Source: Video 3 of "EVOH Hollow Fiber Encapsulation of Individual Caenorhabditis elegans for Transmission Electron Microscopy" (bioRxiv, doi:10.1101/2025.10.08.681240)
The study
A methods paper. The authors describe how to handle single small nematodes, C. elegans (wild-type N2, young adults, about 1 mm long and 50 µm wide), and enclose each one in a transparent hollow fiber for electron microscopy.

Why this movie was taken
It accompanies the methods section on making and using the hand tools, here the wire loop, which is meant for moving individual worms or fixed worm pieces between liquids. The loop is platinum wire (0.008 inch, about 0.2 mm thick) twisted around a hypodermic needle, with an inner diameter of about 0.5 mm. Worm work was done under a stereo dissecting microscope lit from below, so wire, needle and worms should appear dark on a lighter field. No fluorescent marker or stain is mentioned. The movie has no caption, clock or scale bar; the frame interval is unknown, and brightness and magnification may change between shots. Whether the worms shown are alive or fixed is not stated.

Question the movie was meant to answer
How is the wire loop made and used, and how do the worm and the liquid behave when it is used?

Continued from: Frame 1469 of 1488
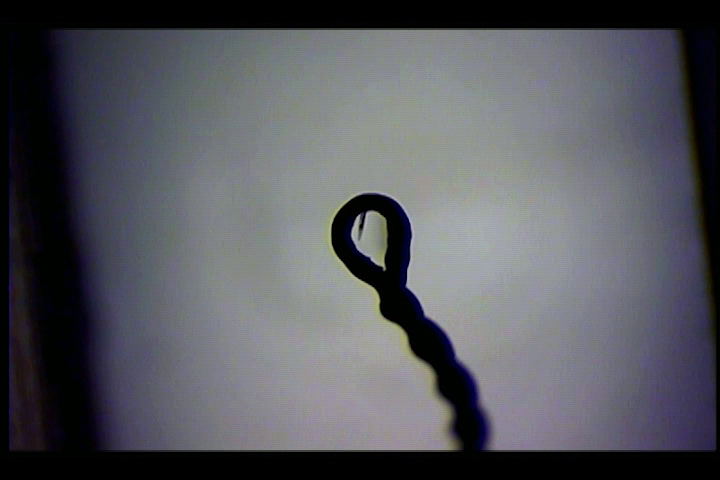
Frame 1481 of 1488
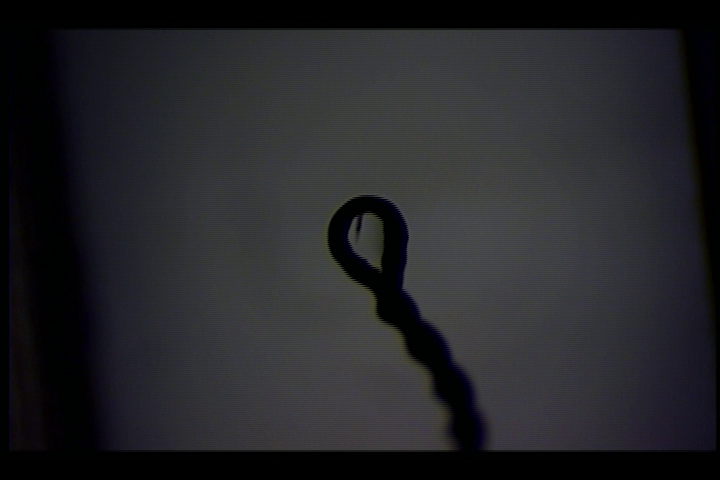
The dissected piece has not visibly changed: it still hangs from the far rim at the same angle and visible length, while the loop shifts and jitters slightly. It rides with the wire instead of lagging or swinging, either because the liquid has settled around it or because it sticks directly to the metal. A body without working muscle would be expected to stay like this, in contrast to the live worm, which kept refolding in its carried liquid.

The soft shading along one side of the opening also persists, so a curved film probably still spans it. The piece therefore probably remains wet, which would protect its tissue from drying forces during transfer. The movie has not shown it being put into new liquid.

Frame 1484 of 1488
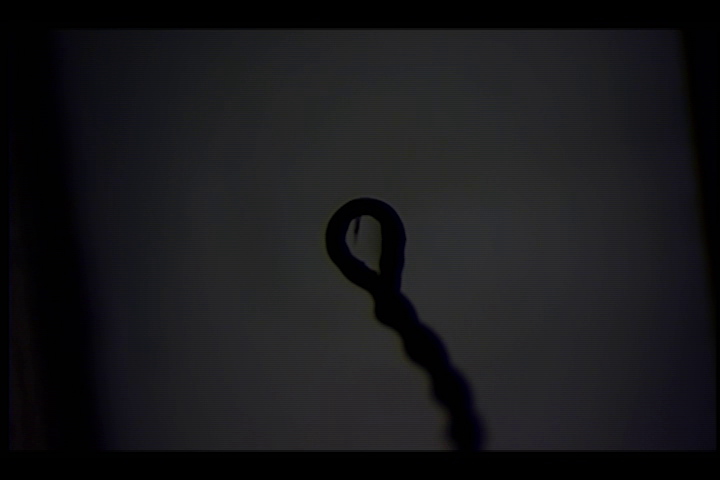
The dissected piece has not visibly changed. It keeps the same angle, straightness and visible length from the far rim as the loop drifts slightly, so it moves with the wire as one unit and shows no bending of its own. The soft shading inside the opening also keeps its place beside the wire, which still fits a curved liquid film at rest, while the overall darkening is only the closing fade.

The best evidence that liquid helps to hold it is the earlier swing after the bridge snapped, together with this shading. Over these few frames the hold is stable, probably through capillary adhesion, but they cannot show how long the piece would stay wet or whether its tissue is intact.

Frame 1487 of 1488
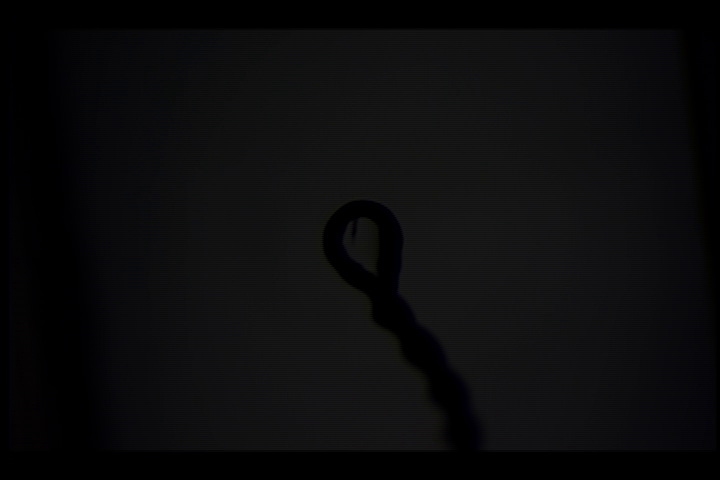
The dissected piece ends the movie as it was, with no visible change. It hangs straight from the far rim with the same angle and visible length, and moves with the loop, so nothing suggests either muscle activity or further settling in the liquid. Soft shading still lies along one inner side of the opening, consistent with a curved film, although direct adhesion to the wire remains possible. The dimming is only the closing fade.

Taken together, the movie supports capillarity as the force that carries worms without pinching them. The live worm kept bending inside its liquid and after release, whereas the still worm and the cut piece were turned by wire and flow. In the liquid, though, the loop often only nudged its target, and several passes were needed before the inert samples stayed with it. Only the live worm was seen back in liquid after transfer; release of the two inert samples, and the condition of their tissue, remain untested here.

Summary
A water-based liquid held by a platinum ring carries a nematode because, at this size, surface tension far exceeds the worm's weight. The loop's wire was twisted around a needle (frame 122, finished by 278). A live worm was bending before capture (265–277), slipped once under the rim (298–301), and by 449 had been lifted in the loop, partly against the wire. It kept refolding, probably by alternating dorsal and ventral muscle contraction, and left the loop when it met new liquid (583–589). There it bent through U, S and C shapes into a ring (to 656). A second attempt probably failed or held it only loosely: the coiled worm reappeared outside the rim and slid outward (664–673).

A still worm held its shallow curve (683–754), was pushed and rolled repeatedly (787–868), and was lifted by 889. It turned mainly as a rod, and the liquid bridge snapped near 990. A dissected piece was nudged several times before it stayed with the loop (1162–1231). Its bridge snapped near 1390, after which it swung inward and stayed at the rim until the end (1405–1487). Muscle probably moved only the live worm; wire and liquid moved the others.

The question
The movie answers most of this. Loop making is clear but brief: wire is wrapped on a needle and twisted (122–278). Use is clear for pickup: the loop is worked around or under the sample, often in several tries, and raised. A meniscus then runs down the shaft, engulfs the ring and breaks (307–361, 901–991, 1325–1391). Release of the live worm takes about six frames, on contact with new liquid. The worm remained active when carried and after transfer, whereas the still worm and dissected piece were turned passively. The film is inferred from the suspended worm, the halo and shading that appears in the opening when the bridge snaps. Neither inert sample is shown released here, although the authors' encapsulation movie shows a fixed piece carried in a loop and left in a drop of buffer. Tissue condition cannot be judged.

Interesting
1. The live worm folds and reopens inside the lifted loop but does not leave it (412–583), though in the bath it slipped under the same rim and later left at once on contact. Surface tension probably outmatches its muscle force while leaving it free to bend. I am fairly sure of the bending, less so of the cause. Film worms with and without a surfactant, in loops of several sizes, and compare bending rate and escape.

2. The worm curls into a ring as the loop arrives (280–295), and again after release, still coiled when the loop returns (652–661). This could be a turning coil, a response to handling, or partly projection. Confidence is low, with one animal and few frames. Compare coiling in transferred and untouched worms, and in touch-insensitive *mec-4* mutants.

3. The still worm and the cut piece are turned without refolding, but the still worm's projecting end reverses its curve as the meniscus arrives (949–979). That could be a stiff curved body rolling over, or capillary force bending it. In live worms, internal pressure is a main determinant of body stiffness (PMC10978802); fixation may replace it, but fixation is not stated here. Measure bending of live, anaesthetised, fixed and freshly cut worms under the same meniscus, then check cuticle and muscle by electron microscopy.

